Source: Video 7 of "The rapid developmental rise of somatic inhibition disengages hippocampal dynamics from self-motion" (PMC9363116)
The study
The authors use two-photon calcium imaging through a cranial window in non-anaesthetised mouse pups, aged 5 to 12 days, to follow how activity in hippocampal area CA1, its relation to the pup's own movements, and its local GABAergic circuits change with age.

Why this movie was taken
It is part of the description of GABAergic axons in living CA1 at different ages. The pup is a 6-day-old Gad1-Cre mouse given a Cre-dependent virus carrying axon-GCaMP6s, a calcium sensor targeted to axons (brighter when calcium rises), so signal should come from GABAergic neurons. Single greyscale panel, one focal plane of three taken at different depths. The plane includes the border between two layers, stratum oriens and stratum pyramidale (cell body layer); the border is not drawn in the movie frames shown. The methods give about 9 frames per second and 2 µm per pixel (field 400 µm wide); playback speed, and whether all frames were kept, are not stated. No clock or scale bar.

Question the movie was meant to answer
Where in this field is there signal from GABAergic neurons and their axons at this age, and how does it change over time?

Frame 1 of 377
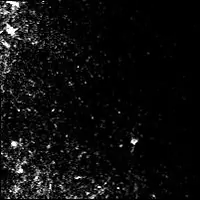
GABAergic interneurons in CA1 extend axons among the pyramidal cells and, through boutons, release GABA onto their bodies, dendrites or axon initial segments. In the adult, basket-cell axons wrap pyramidal cell bodies densely, restraining and timing their firing; from other work, this perisomatic innervation is still being built in the first postnatal week. The movie probes how far it has come at day 6 and when these axons are active: spikes open calcium channels, and axon-GCaMP6s brightens as calcium rises, then fades slowly.

At this moment, labelled neuropil is very uneven. Fine puncta and short segments, probably axon pieces and boutons crossing the plane, crowd one side and thin out to near darkness on the other. The dense side is probably stratum oriens and the sparse side stratum pyramidale, which would fit few GABAergic axons yet among the pyramidal cells. Patchy viral expression, a tilted plane or silent, dim axons could also produce this gradient. A few compact bodies 10–20 µm across, some with stubby processes, are probably interneuron somata, since axonal targeting is incomplete; one sits alone in the sparser territory. A single frame cannot separate high calcium from strong expression, so activity remains undetermined.

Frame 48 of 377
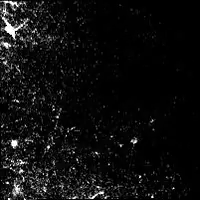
GABAergic neurites across the dense territory brighten together twice, each time to about three times their resting signal, and dim between. From frame 1 the neuropil first fades for about ten frames. The first episode builds over about three frames and fades within six, and a second, slightly stronger one is now declining. Shared input could recruit many GABAergic axons together, as in early CA1 network events known from other work.

The multipolar soma at the dense edge joins both, showing a branch about 30 µm long. These processes are too long to have grown this fast, so calcium probably rose in existing neurites. After the first episode the soma takes about six frames longer than the neuropil to lose half its signal, as expected if calcium clears more slowly from a thick compartment. The lone soma brightens in both episodes too. A round soma elsewhere in the dense territory stays bright, but it is near the display limit, so it could hide a change.

The pup probably moved in the second episode: a blank strip up to about 8 µm deep shows that the image was realigned. The first has at most a very thin strip. Many fine specks do not persist in place, so I was too ready to read individual ones as boutons; the dense-to-sparse gradient does persist.

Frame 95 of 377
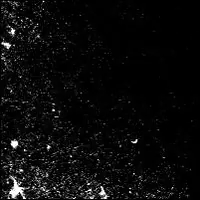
GABAergic neurites go through two more shared episodes, with individual interneurons keeping partly different timing around them. The first is brief and weak, gone within about five frames. The second rises within two or three frames, brings out beaded strands that are more convincing as axons than isolated specks, and has largely faded by now. Network drive onto GABAergic cells fits both, and neither comes with a clear realignment of the image, so a large sideways movement is not needed to explain them.

The multipolar soma loses its visible branches early and answers only modestly, so its calcium has probably fallen. Its smaller neighbour stays dim for some 15 frames, then jumps with the first episode and again, more strongly, with the second. Two cells at the far edge of the dense territory brighten with the second episode but reach their maximum about five frames after the neuropil has peaked, one after a short dip. That late firing favours cell-specific calcium rises over one uniform change, although a tilted plane moving in depth could still contribute.

The far side of the sparse territory stays dark even during the stronger episode, making silent labelled axons a weaker explanation there; few axons or poor labelling remain possible.

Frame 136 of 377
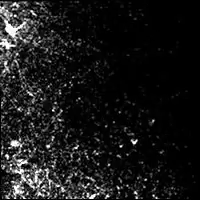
GABAergic neurites across the dense territory go through another shared episode and are now near the peak of the next, with two weaker rises in the lull between. The first is gone within about seven frames. In the present one a meshwork of strands appears and the multipolar interneuron shows a larger soma with two thick branches. During the earlier of the weak rises, a beaded strand nearly 50 µm long stands out and vanishes, probably one axon firing more strongly than its neighbours or crossing the plane briefly.

Shared network input could drive these episodes, but movement is hard to exclude: in both, the persistent round soma slightly dims or loses its sharp outline as the neuropil brightens, and the lone soma changes from a crescent to a similar V, as if the plane shifted. A pup movement could do both, since in early CA1 twitches often trigger activity.

More puncta appear around the lone soma, but the far sparse territory stays dark, consistent with few labelled axons there.

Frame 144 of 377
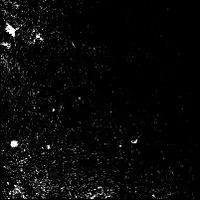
The shared episode ends: neurites across the dense territory dim progressively from just after its peak, leaving sparse, flickering specks. With spiking over, pumps and exchangers would clear calcium, fastest in thin neurites because of their high surface-to-volume ratio. The multipolar interneuron fits this, losing one thick branch and most of the other while its soma stays bright. If all frames were kept, the fall takes under a second, fast but possible for GCaMP6s after weak firing.

Motion remains a rival: the round soma regains its sharp outline and the lone soma its crescent as the neuropil dims, as expected if the plane settled back.

During the fading, a beaded strand about 60–70 µm long stands out in the dense territory and dims within a few frames, probably one axon firing late. Near the multipolar cell, scattered puncta give way to a small, bright, branched structure, perhaps another interneuron or axon cluster becoming active. The far sparse territory stays dark.

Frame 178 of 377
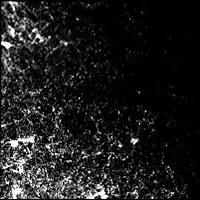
GABAergic neurites go through two more shared episodes, the second now the most widespread so far. The first starts locally, with a branched interneuron about 55 µm from the round soma and strands near the multipolar cell, then spreads across the dense territory before fading within about six frames. After a quiet spell, a meshwork lights up, as expected if network input recruits many interneurons.

Individual cells do not simply follow it. A thick process about 30 µm long beside the round soma appears early in the first episode, is gone when the neuropil peaks, and returns in the same place now, so it is probably an existing neurite with its own calcium timing. The multipolar soma has shrunk and stays compact while its neighbour brightens. The lone soma again fills out in each episode, so movement may still contribute.

Puncta and short strands now reach past the lone soma, so silent, dim axons probably account for some earlier darkness there; only the farthest sparse territory stays nearly empty.

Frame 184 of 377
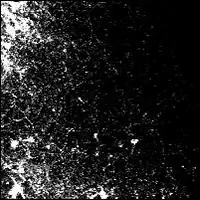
The widespread episode was still building at the last note: GABAergic neurites brighten for about three more frames, carrying signal well into the sparse territory, then fade there and across most of the dense territory. The corner around the multipolar interneuron behaves differently. Its neuropil keeps brightening until it engulfs the somata there, and stays bright while the rest dims. Sustained firing in this local group of interneurons could keep calcium high after a shared drive ends. A tilted plane settling into densely labelled tissue could look the same, and the lone soma again changes outline, so movement remains possible.

As the meshwork thins, a beaded strand some 60–80 µm long emerges near the border with the sparse territory, then another at an angle to it. Both fade, leaving one short segment that holds its place for four frames, probably a stretch of real axon. The thick process beside the round soma weakens along with the surrounding neuropil, as expected of a thin neurite clearing calcium. That soma stays bright, but it is close to the display limit, so it cannot show whether its own calcium fell.

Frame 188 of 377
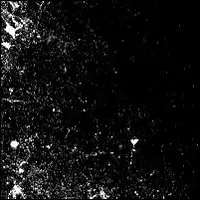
The locally prolonged signal in the corner now ends: its neuropil fades over about four frames and uncovers the multipolar interneuron, with thick, angled branches, and its smaller neighbour beside it. Both cell bodies stay bright, as expected if calcium clears faster from thin neurites, or if the cell bodies simply express more sensor. If every frame was kept, this takes under half a second, quick for GCaMP6s, so a shifting plane may contribute.

As the background falls, single axons probably stand out: two beaded strands, each roughly 50 µm long, hold their places for three or four frames, one deep in the dense territory and one toward the lone soma. A third, near the border, fades. The lone soma gains a beaded process of about 50 µm, probably its own neurite, either brightening or entering the plane. That cell fills out again while the neuropil dims, so I tied its outline too closely to shared episodes; movement need not explain both.

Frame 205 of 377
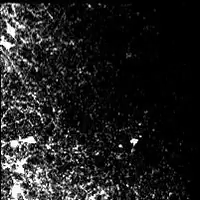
After a quiet spell of about a second and a half, GABAergic neurites across the dense territory light up together, strongly, though so far still short of the height reached in the previous episode. Calcium first falls: axonal strands and the lone soma's process fade early, the branched interneuron near the round soma nearly disappears, the multipolar cell shrinks, and the round soma stays bright. Then, within three frames, a meshwork of long, crossing strands emerges and the branched cell regains a large soma and thick branches. If no frames were skipped, that is about a third of a second, possible for GCaMP6s if many interneurons fire in a burst.

The pup probably moved too: a blank strip at one edge suggests the image was realigned by several micrometres, and the round soma again loses its crisp outline. A twitch could trigger the firing, shift the plane, or both.

The thick process beside the round soma returns as a broad wedge, so it may belong to another interneuron. Puncta reach past the lone soma, but the farthest sparse territory stays dark even now, favouring few labelled axons there.

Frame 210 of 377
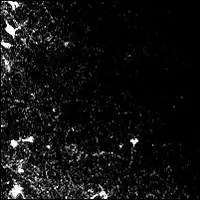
The shared episode strengthens for about two more frames, reaching about four-fifths of the height of the previous one, and then collapses, with most GABAergic neurites dimming as calcium is probably cleared. The branched interneuron near the round soma loses its thick branches and shrinks to a small soma. In the corner of the dense territory, fading neuropil again uncovers the multipolar cell with its angled branches, repeating the earlier sequence.

One axon behaves differently. A beaded strand running from the dense territory toward the lone soma emerges as the meshwork begins to thin, is clearest after general dimming has begun, extending for more than 100 µm, and is still faintly traceable now. The lone cell's process reappears where it was before and lengthens to about 50 µm, so it is probably the cell's own neurite. Both stand out when the round soma has already regained its sharp outline, so late activity is plausible, though the plane may still be moving. GABAergic axons therefore do cross part of the sparse territory, while its farthest side stays dark.

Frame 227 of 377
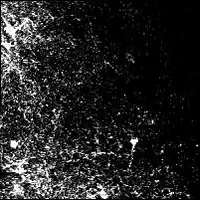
GABAergic interneurons go through a quiet spell, then another broad shared episode. Neurites keep dimming, the multipolar soma in the corner shrinks but stays bright, and the lone soma thins to a crescent and loses its process. In the lull, a small branched structure some 50 µm from the multipolar soma brightens for several frames. It lies where a similar one appeared in earlier lulls, so it is probably a lasting cell or neurite that can fire on its own. Within the last three frames, a meshwork fills the dense territory, engulfs the corner somata and brings back the branches of both the multipolar cell and the branched cell near the round soma.

This time the round soma largely keeps its size and outline, so a plane shift explains the rise less well than before and network-driven calcium entry gains ground, though the lone soma still fills out. The thick process beside the round soma is only beginning to show, later than the neurites around it.

The lone cell's beaded process and part of the axon running toward it return in the same places, strengthening their reading as lasting neurites. Puncta spread farther among presumed pyramidal cells, leaving only the outermost part nearly dark.

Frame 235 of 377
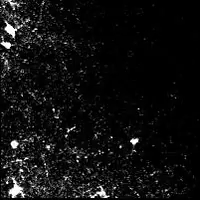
The shared episode lasts for several more frames, then ends, with GABAergic neurites across the dense territory dimming steeply over about the last three frames as calcium is probably cleared. The multipolar soma and its smaller neighbour in the corner emerge from fading neuropil for a third time and stay bright, while puncta retreat from the sparse territory. The process beside the round soma appears one frame into the interval, peaks a frame later, more weakly than in the last two episodes, and fades with the rest, so it joined this episode a little late.

Several strands hold their places from near the peak into the decline: an oblique one above the round soma, a straight one beyond the branched cell near that soma, and a curved one, 40–50 µm long, between the round soma and the lone cell. Such steadiness favours real calcium loss over a shifting plane, although the round soma sharpens. The curved strand outlasts the others and still shows about half its length now, so this axon probably fired later or longer.

The lone cell's process and the axon toward it weaken, return briefly together just before the collapse, then fade. A second burst could do this, as could a small movement; the dense neuropil as a whole also recovers slightly at that moment.

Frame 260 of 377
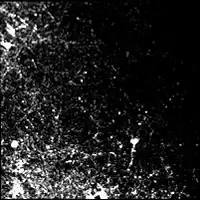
GABAergic interneurons fall nearly silent, then enter another broad shared episode. For roughly 17 frames calcium probably drains: the multipolar soma and its neighbour in the corner shrink, the branched cell near the round soma dims, and the lone soma thins until only specks remain. If no frames were skipped, this is about two seconds, a more comfortable pace for GCaMP6s than the earlier collapses.

Late in the lull, a few thin strands light up around the corner somata, and the lone soma begins to recover, so some axons probably fire ahead of the rest. Within the last four frames a meshwork fills the dense territory, somata regain branches, and the lone cell's process returns in its old place, about 55 µm long.

The round soma and two small bright spots near it hold their positions throughout, favouring calcium over a plane shift, although a locally tilted plane remains possible. That soma's constant brightness suggests saturation or chronically high calcium. The outermost sparse territory stays nearly empty.

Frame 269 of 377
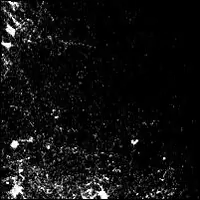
The shared episode peaks within about three frames, about as strong as the strongest so far, and then collapses, with most GABAergic neurites dimming as calcium is probably cleared. At the peak, neuropil engulfs the corner somata, which then re-emerge with thick branches, as in earlier episodes. The lone cell's process fades during the decline while its soma stays bright.

The process beside the round soma appears abruptly one frame after the last note, with the episode, and loses half its signal only about a frame after the neuropil does. Because it is brighter than its surroundings, it remains visible once the meshwork has faded, resolving into a thin neck about 30 µm long ending in a knob. It probably belongs to the round soma, although the knob could be a small neighbour touching it. Its timing therefore follows the shared drive here rather than an independent burst.

The oblique strand above the round soma returns where it was in the last episode, supporting a lasting axon. A beaded strand about 65 µm long, running from the corner toward the sparse territory, stands out as its surroundings darken; the outermost sparse side stays nearly empty.

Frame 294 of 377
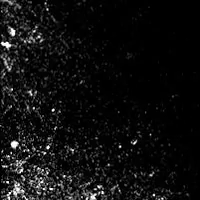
GABAergic interneurons drain calcium from the last shared episode, take part in another brief one, fall quiet again, and are now beginning or passing through a weaker rise. The corner somata lose their thick branches over about eight frames. A meshwork then lights up across the dense territory, re-brightening those somata, and is gone within nine frames, about a second if none were skipped. The present rise raises many fine puncta but few long strands, and the somata stay compact, so the drive may be weaker or only starting; slight blur or a plane shift could also hide strands.

The round soma and the two spots near it keep their positions throughout, which favours calcium over large movement. Its knobbed process thins and vanishes, and in the strong episode only a tangle of short strands appears in that place, so I assigned the process to this soma too confidently.

The lone cell shrinks to a crescent without regaining its process. A bright point about 30 µm away now persists through both the episode and the lull, perhaps a bouton or neurite crossing the plane. The farthest sparse side stays nearly empty.

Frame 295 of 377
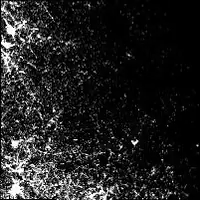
GABAergic neurites across the dense territory brighten together within one frame, so the modest rise I thought might reflect weak drive was at least partly the start of a strong shared episode. A synchronous burst could do this by opening calcium channels in many axons at once. The corner somata regain thick branches, the branched interneuron near the round soma reappears with a large soma, and a meshwork surrounds them.

The signal about doubles in a tenth of a second, if no frames were skipped. That is brisk but within reach of the sensor, since widely used GCaMPs half-rise in about 100 ms after single spikes in pyramidal neurons [PMC10060165]. The round soma turns angular, and its two neighbouring spots and the point beside the lone soma stand out less, as a small movement or simply brighter surroundings would produce. The image shows no clear realignment at this moment, so a large sideways shift is unlikely, but a small shift in depth remains possible.

A comb-like structure about 45 µm long above the round soma may be a neurite distorted by motion during scanning. Puncta spread past the lone soma, but the farthest sparse corner stays dark, still consistent with few labelled axons there.

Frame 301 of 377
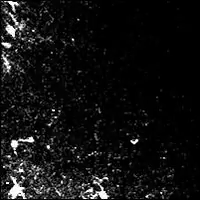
The shared episode strengthens for one or two frames and then collapses, with most GABAergic neurites dimming over about four frames as calcium is probably cleared. Thick compartments hold their signal longest: the corner somata keep short, thick branches, and branched cells along the edge of the dense territory stand out as thin axons fade, as expected from their smaller surface-to-volume ratio.

The knobbed process beside the round soma appears abruptly near the peak and stays bright after the meshwork has gone, repeating its earlier behaviour. The round soma also shows finer processes, one still pointing away from the knob, which strengthens the case that it is an interneuron with neurites, although the knob may be a touching neighbour. A plane shift could have exposed them.

The lone cell's process returns briefly and fades. The comb-like structure keeps its place and breaks into beads, so it is probably a real beaded neurite rather than mainly a motion artefact. Puncta withdraw from the sparse territory.

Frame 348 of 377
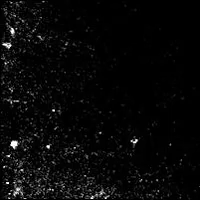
GABAergic interneurons drain the last episode's calcium, go through one slower, weaker shared episode, and return to near-silence. The neurites are dim within eight frames and the knobbed process vanishes. About midway the neuropil climbs in steps over some six frames to roughly half the last peak. An interneuron at the far edge of the dense territory and the neurites around it lead, a few frames ahead of the rest, and branched somata along that edge stay bright longest. Local firing that then spreads could do this, unlike the near-simultaneous bursts before.

Blank edge strips, up to about 16 µm deep, show that the pup moved, first at the episode's peak and early decline and again later. During the second bout the neuropil sits at its lowest, so movement alone does not light up these axons. The lone soma brightens only slightly with the episode and nearly disappears as it fades.

In the later lull, the smaller corner soma brightens with a short process while most neuropil stays dim, probably an independent calcium rise. The lone soma also fills from a crescent to a broken ring. Its dark centre may be the nucleus, from which GCaMP is usually excluded, so the crescent may be cytoplasm seen at the plane's edge. The farthest sparse territory stays nearly dark.

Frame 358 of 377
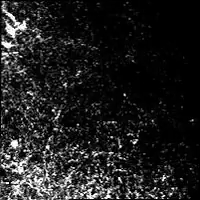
GABAergic interneurons stay near-silent, then are recruited into another strong shared episode. Neurites remain low for about six frames and recover slightly over the next three, and within the last two a meshwork fills the dense territory. A network-driven burst would raise calcium this broadly. The round soma and its two neighbouring spots keep their positions, so large lateral movement is unlikely, although a small depth shift could add to so fast a rise.

The corner cells probably lead. The smaller soma brightens first, reaching half its peak about three frames before the neuropil, then a thin oblique strand appears at the larger one, and by the current frame this path is a thick branch with a second beside it. Calcium is therefore probably rising in an existing neurite before the wider burst.

The lower spot near the round soma now lies along a strand about 80–90 µm long, so it may be a large varicosity rather than a separate small cell. The knobbed process stays absent. Puncta reach past the lone soma, but the farthest sparse corner remains dark.

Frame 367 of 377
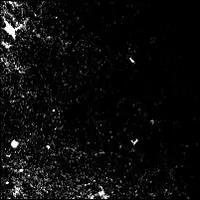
The shared episode peaks within one to three frames and then collapses, as calcium is probably cleared from GABAergic neurites across the dense territory. Most of the meshwork fades over about six frames, or two-thirds of a second if none were skipped. At the peak, neuropil engulfs the corner cells, which re-emerge afterwards, the larger still with an angled branch. An interneuron at the dense edge brightens abruptly near the peak and keeps its soma signal after its surroundings dim, consistent with slower clearance from somata, though a small depth shift could have exposed it.

An oblique strand about 40 µm long above the round soma strengthens at the peak and fades with the rest. The lower spot beside that soma outlasts its strand, so its identity as a varicosity is less secure.

Late in the decline, a rod about 13 µm long brightens in the sparse territory, perhaps one axon segment firing independently or entering the plane. The farthest sparse side stays nearly dark.

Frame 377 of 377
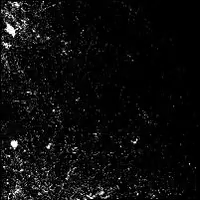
GABAergic interneurons go through one last, weaker shared rise and are quietening as the movie ends. Neuropil reaches its low after about two frames, nearly doubles over the next three, then fades over the final frames to a little above its resting level. The rise spans almost the whole dense territory, though it is brightest around the corner somata, and few long strands appear, so input probably recruited many interneurons weakly. Puncta smear briefly at the onset, as if the pup moved. The multipolar soma loses its branch and shrinks but stays bright, while the round soma hardly changes.

The rod in the sparse territory holds its place for about three frames, briefly with a bright point some 30 µm away, then disappears as the neuropil rises. This favours a real axon segment with its own timing, though a depth shift remains possible.

Over the whole movie, GABAergic signal recurs mainly in presumed stratum oriens. Some axons enter the presumed pyramidal layer, where strands past the border return in the same places, but its farthest side stays nearly empty. This is consistent with immature innervation, but silent or unlabelled axons cannot be excluded.

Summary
GABAergic interneurons probably fire both alone and in shared bursts; spikes open calcium channels, so axon-GCaMP6s brightens, then fades as calcium is cleared. Times assume 9 frames per second with none skipped, about 42 s in all. Shared episodes run through the whole movie: neurites across the dense territory light up together about 16 times, every 1–4 s. Those of the first 17 s are weaker (near 3, 5, 7, 10, 12, 15 and 17 s), and the strongest come near 20, 23, 25, 29, 33 and 40 s. Between them, single cells and strands sometimes brighten alone. Most episodes lose half their signal in about half a second, and the multipolar soma takes typically 0.4 s longer, as expected if calcium clears faster from thin neurites. Network input could drive this; in neonatal rats sensory feedback from movements is thought to trigger early sharp waves [PMC10217913]. The pup did move: blank edge strips accompany several episodes. Movement alone is not enough, however, since others show no clear strip, and near 37 s the image is realigned while the neuropil is at its dimmest. Shifts in depth cannot be excluded. The field ends quietening.

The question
The movie answers this partly. GABAergic signal recurs in neuropil and somata of the dense territory, probably stratum oriens, and thins toward the presumed pyramidal layer, whose farthest side stays nearly empty (frames 1 and 377). Shared episodes carry puncta past the lone soma (178, 227, 295), and strands return in the same places, so some axons do enter the sparse territory. This fits perisomatic innervation that is still immature at day 6. The layer border is not drawn, however, and tilt, patchy expression or silent axons could contribute. The changes over time are clear, but movement and calcium are not fully separated.

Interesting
1. The lone cell in the sparse territory repeatedly shows a beaded process about 55 µm long (227, 260). It could be an early interneuron axon or a dendrite. I am fairly sure the process is real, not of its type. Sparse labelling with ankyrin-G staining could tell.

2. The knobbed process beside the round soma mostly rises and falls with the shared episodes, but once, at 149–150, it brightens and fades before the neuropil peaks. This could mean local calcium entry, a different cell touching that soma, or a small depth shift. The round soma cannot help, because it is close to the display limit throughout. Confidence is low from one clear case. Volumetric imaging with a calcium-insensitive structural marker would test this.

3. The smaller corner interneuron brightens about three frames before the wider episode at 358, and far-edge cells lead the slower episode between 301 and 348. They could be hub-like cells, as early-born GABA neurons are in the neonatal hippocampus [PMC7486410], or simply brighter ones. The lead is not consistent: over 15 episodes the smaller corner soma was ahead by only about half a frame on average, and the multipolar soma not at all. Longer recordings with movement tracking, then single-cell optogenetic stimulation, could test whether any cell leads.

